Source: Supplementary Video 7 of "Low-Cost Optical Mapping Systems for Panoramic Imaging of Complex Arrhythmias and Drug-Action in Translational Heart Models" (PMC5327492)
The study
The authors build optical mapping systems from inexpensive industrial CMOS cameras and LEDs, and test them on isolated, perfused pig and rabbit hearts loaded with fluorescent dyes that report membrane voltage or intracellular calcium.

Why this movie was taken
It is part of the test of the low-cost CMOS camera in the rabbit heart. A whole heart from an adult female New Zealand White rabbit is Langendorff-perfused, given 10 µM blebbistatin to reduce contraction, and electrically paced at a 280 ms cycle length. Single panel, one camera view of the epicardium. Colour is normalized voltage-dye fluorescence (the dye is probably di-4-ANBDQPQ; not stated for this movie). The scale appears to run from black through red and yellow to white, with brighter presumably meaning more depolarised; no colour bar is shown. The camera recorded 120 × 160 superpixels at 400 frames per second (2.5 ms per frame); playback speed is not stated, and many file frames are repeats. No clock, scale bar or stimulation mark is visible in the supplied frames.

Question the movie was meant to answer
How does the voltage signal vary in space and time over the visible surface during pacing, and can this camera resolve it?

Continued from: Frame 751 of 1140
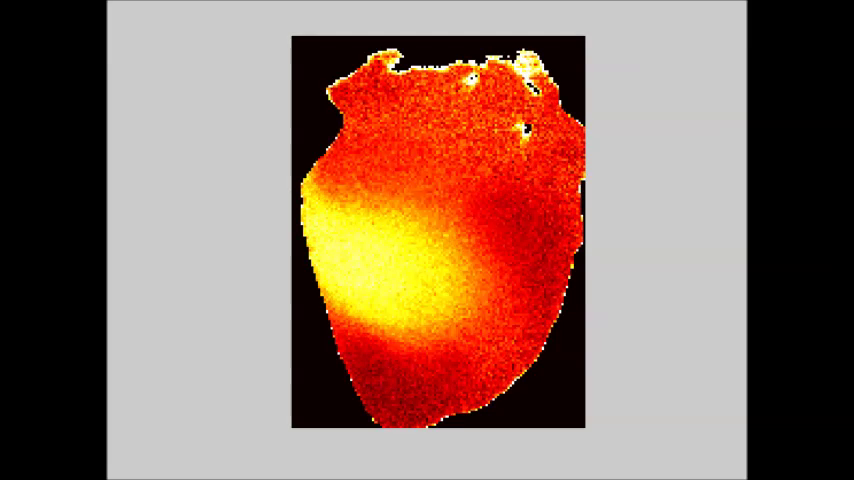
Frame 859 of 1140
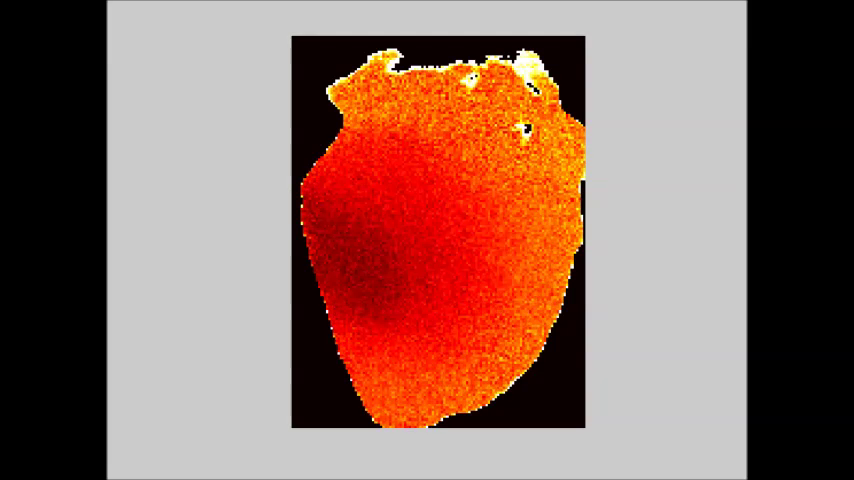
The fourth beat has activated the ventricle, sloped through its plateau and is now repolarising. Depolarisation reaches nearly everything but the far flank within about 23 ms, if camera frames are doubled. Recovery takes several times longer: the margin of origin sags faintly by about 70 ms, deepens into an oblique patch, and is near rest at 135 ms while the far flank and apex lag. Meanwhile the whole wall loses voltage together, as expected when Ca²⁺ current wanes everywhere and K⁺ currents grow. The early patch falls as fast overall as muscle elsewhere, but its final decline is slightly drawn out. Current from still-depolarised neighbours through gap junctions could do this and would blur its edge.

At the base, a second rise starts in the middle and far part and spreads to the far rim and the opposite corner. The corner holds a partial level until ventricular recovery is under way, then a front crosses it to its tip within about 10–15 ms, and it fades partway in the next 25 ms. A travelling front, quick rise and early decline suit a short, triangular atrial action potential after retrograde conduction, and make beat-locked motion unlikely.

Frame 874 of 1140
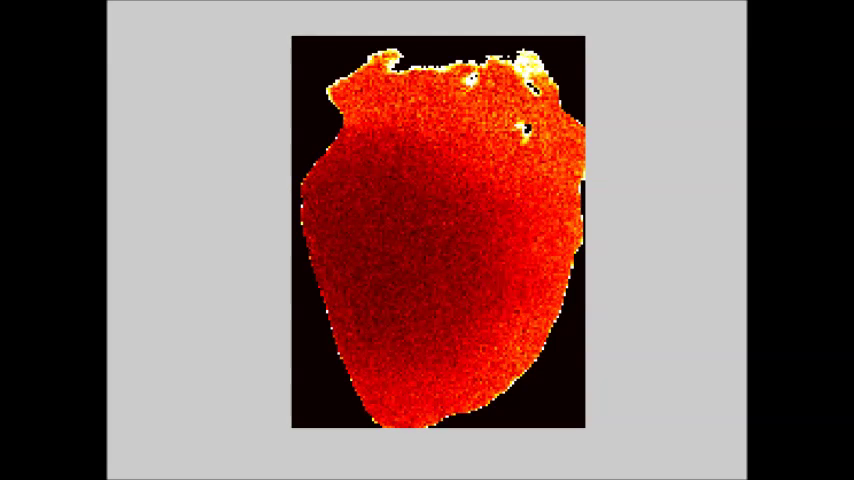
The fourth beat is finishing repolarisation across the mid-ventricular wall. Myocytes in the first-recovered patch are already near their floor and barely change. Their neighbours toward the base and far wall drop quickly over roughly the first 12 ms, if camera frames are doubled, then level off beside them, so the oblique patch dissolves into one broad recovered zone. A fast fall that flattens fits terminal repolarisation: as the membrane becomes more negative, inward-rectifier K⁺ channels are relieved of block and pass more outward current, which probably speeds recovery until voltage nears the K⁺ equilibrium potential and the driving force fades.

The recovered zone spreads less toward the apex, echoing the steep apical edge during activation, as expected if recovery largely inherits the activation order. The apex, far flank and base are also dimming but stay higher, partly through late recovery and partly through normalisation. Four beats now recover in the same order without obvious alternans.

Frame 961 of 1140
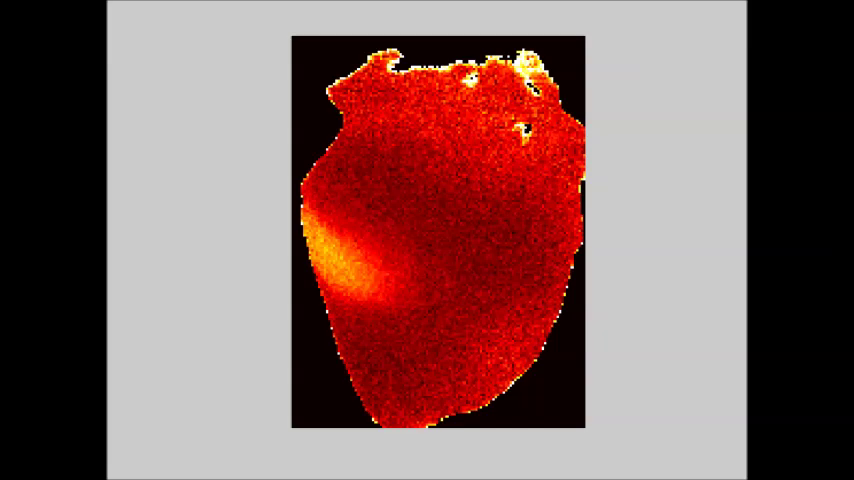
The ventricle has finished its fourth recovery, rested, and fired a fifth beat from the same mid-ventricular margin. The far flank and apex drop most of the way within roughly 20 ms, if camera frames are doubled, then settle slightly further. The wall then stays flat for about 80 ms. Working ventricular myocytes normally have little pacemaker current and strong inward-rectifier K⁺ current, so they hold near rest until current arrives from outside. The margin shows no obvious slow drift either; it brightens faintly, then within about 18 ms becomes a strongly depolarised oblique patch. This suits a pacing stimulus, although a small automatic focus could look alike.

The basal tissue dims with the ventricle and shows no separate rise before this onset. A sinus beat conducted down from the atria is therefore unlikely, which fits the retrograde interpretation of the later basal signal. Five onsets near 280 ms apart support continued one-to-one capture.

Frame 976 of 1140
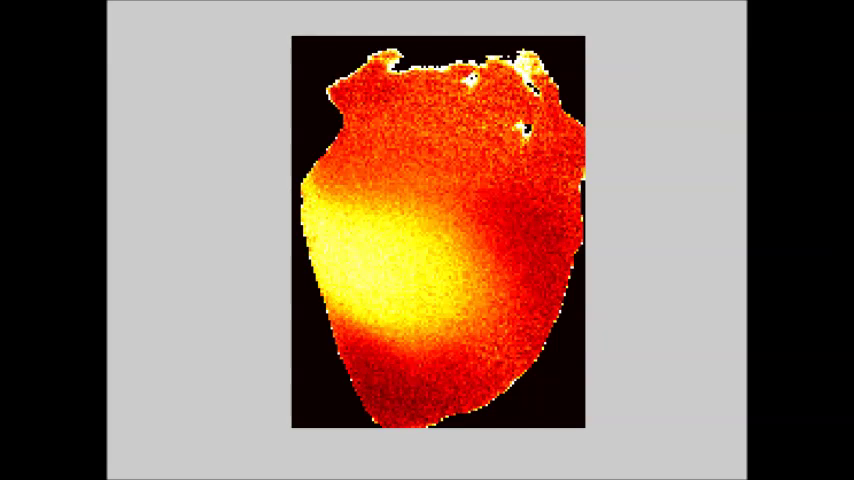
The fifth beat is recruiting the mid-ventricular wall, and its shape changes steadily as it spreads. At first, depolarised myocytes extend the patch mainly along its own oblique axis. Over roughly the next 9 ms, if camera frames are doubled, it widens sideways almost as fast as it lengthens and rounds into a broad oval, with its long axis turning somewhat, while cells near the origin climb toward the plateau. In ventricular muscle generally, fibre direction rotates with depth, so a wave may first elongate along surface fibres and then be reshaped by deeper, rotated layers. That could explain the rounding and turning here, although scattered light, a source at depth and the margin cutting off one end would also affect the shape.

The basal ventricular wall again rises weakly as one broad band over about 7–9 ms. The rise is weaker at the basal corner, as expected if that tissue is atrial and insulated by the fibrous atrioventricular ring. The far mid-wall and origin-side apex remain least activated, again with no obvious change in route.

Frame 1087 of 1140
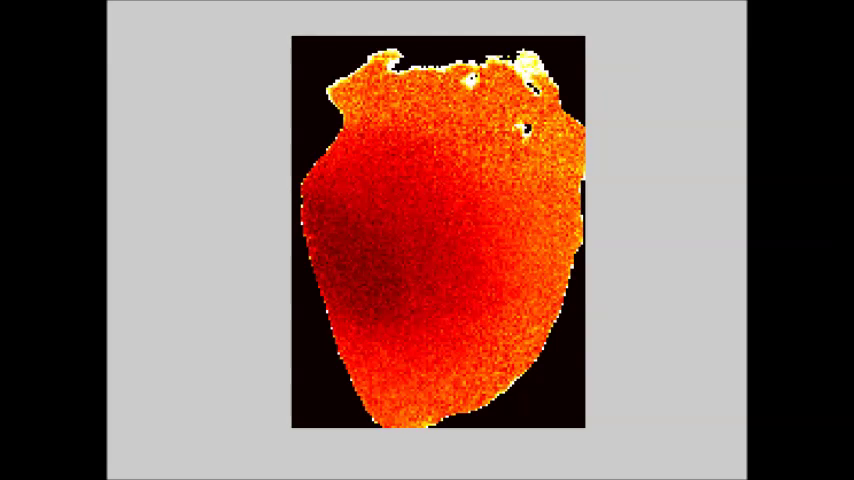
The fifth beat has activated the ventricle, passed through its plateau and is now repolarising by the same sequence. All but the far flank is depolarised within about 24 ms, if camera frames are doubled. Signal sags slightly over the next 22 ms, probably as Ca²⁺ current inactivates. Transient outward K⁺ current may add little, because in rabbit it recovers slowly between fast beats.

A faint recovering spot at the margin of origin appears by about 70 ms and deepens into an oblique patch now near rest. The far flank reaches that patch's earlier intermediate level very roughly 45 ms later, a little more than its activation delay of about 38 ms. In many ventricles, late-activated muscle fires shorter action potentials, which evens out recovery. No such compensation shows here; far-wall action potentials are, if anything, slightly longer, so the activation order carries through to recovery.

The middle and far base again show a second rise before the opposite corner, which climbs about 117 ms after the ventricular onset and partly fades during ventricular recovery. Across five beats that delay varies by no more than about one camera frame, which supports retrograde atrial activation coupled to each ventricular beat; motion is less likely to give so quick and ordered a rise.

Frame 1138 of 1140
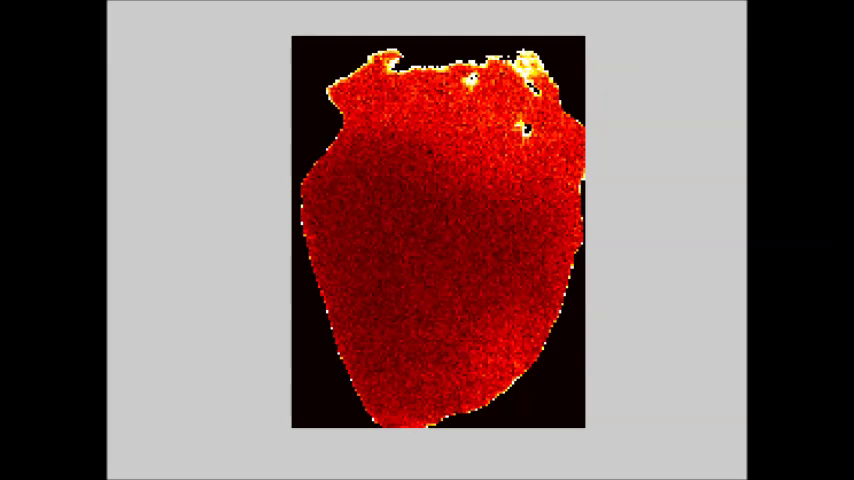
The ventricle completes its fifth repolarisation and returns to electrical rest, where the movie ends. Over roughly the first 20 ms, if camera frames are doubled, the recovered zone widens from the margin of origin across the mid-wall and into the apex. The far flank follows within about 10 ms more, apart from a faint tail, and the wall stays near its floor for about 35–40 ms until the end. Outward K⁺ current has probably brought most myocytes close to the K⁺ equilibrium potential, where little net current remains, while Na⁺ channels regain availability.

The apical flank keeps falling for about 20 ms after the mid-wall has settled, as expected for late-activated muscle, then levels off while still slightly raised. Its final level matches that of earlier rests, so uneven normalisation remains the better reading of that offset. The basal tissue also dims and levels off, without firing separately.

No sixth onset appears, as expected, because at the earlier spacing it would fall after the movie ends. Across five beats, the camera resolves a repeatable order of activation and recovery without obvious alternans, although depth and scatter blur the fronts.

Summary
This perfused rabbit ventricle fires five similar action potentials, each starting just inside the same mid-ventricular margin. Times assume each camera frame is shown about twice, so the movie spans roughly 1.4 s of heart time. Strong oblique patches appear near frames 64, 286, 514, 736 and 961; measured at the same signal level, onsets are about 280 ms apart. Na⁺ current and gap-junction coupling probably carry each wave inward, at roughly 0.7 m/s if the ventricle is 25–30 mm wide. It rounds into an oval, then takes the apex and most of the wall, reaching the far flank last, within about 40 ms. After a shared, sloping plateau, probably sustained by Ca²⁺ current, K⁺ currents repolarise the muscle. The origin has lost a fifth of its signal about 80 ms after its own upstroke, roughly 40 ms after the far flank depolarises, and the far flank trails recovery by about 45–50 ms. Action potentials near the origin last very roughly 140–150 ms. The wall then rests for about 75–80 ms before the next beat. The route and order repeat without obvious alternans or re-entry.

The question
The voltage signal varies as a repeating wave. Depolarisation spreads from one margin toward the far flank, and recovery follows broadly the same order. The movie answers the question clearly for the pattern and only partly for its measurement. Rest (frames 1, 1138), onset (64, 286, 514, 736, 961), spread (73, 301, 523, 751, 976) and recovery (184, 412, 640, 859, 1087) are well separated from noise, so this camera resolves the sequence over most of the ventricle. It cannot give absolute voltage, single-cell upstrokes or firm conduction speed, and no stimulus mark confirms the pacing site, although the earliest rise lies on the visible face. Uneven normalisation limits the base and apical flank, and timing depends on the frame-repeat assumption.

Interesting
1. Basal tissue makes a second, abrupt rise during every ventricular recovery. It begins in the middle and far base about 95 ms after the ventricular onset and sweeps to the opposite corner by about 117 ms, with a delay that hardly varies over five beats. This is probably retrograde atrial activation. In the same study's rabbit fibrillation movie, the corresponding corner fires brief spikes mostly 205–240 ms apart while the ventricle cycles about every 120 ms, so it behaves as electrically separate tissue. Confidence: fairly high that it is atrial, moderate that conduction is retrograde. Test: record an atrial electrogram and block the atrioventricular node.

2. The recovery delay at the far flank slightly exceeds its activation delay (about 47 against 38 ms), because half-height action potentials are about 10 ms longer there than at the origin. Late-activated muscle therefore shows no compensating shortening. Confidence: moderate, as recovery edges are gradual. Test: map local action potential duration while pacing from different sites. If duration is nearly uniform, the recovery order should follow the site; fixed regional differences would not move with it.

3. A band of basal ventricular wall about half the heart's width reaches half-height within about 3 ms, an apparent speed at least three times that across the mid-wall. This could be a wave arriving from deeper layers, perhaps through Purkinje fibres. Light scattered from the surface oval could add to the early foot but does not readily explain synchronous full activation. Confidence: moderate for a deep or broadside front, low for Purkinje involvement. Test: record with transmural plunge electrodes, chemically ablate the endocardium, or compare dyes excited at different depths.

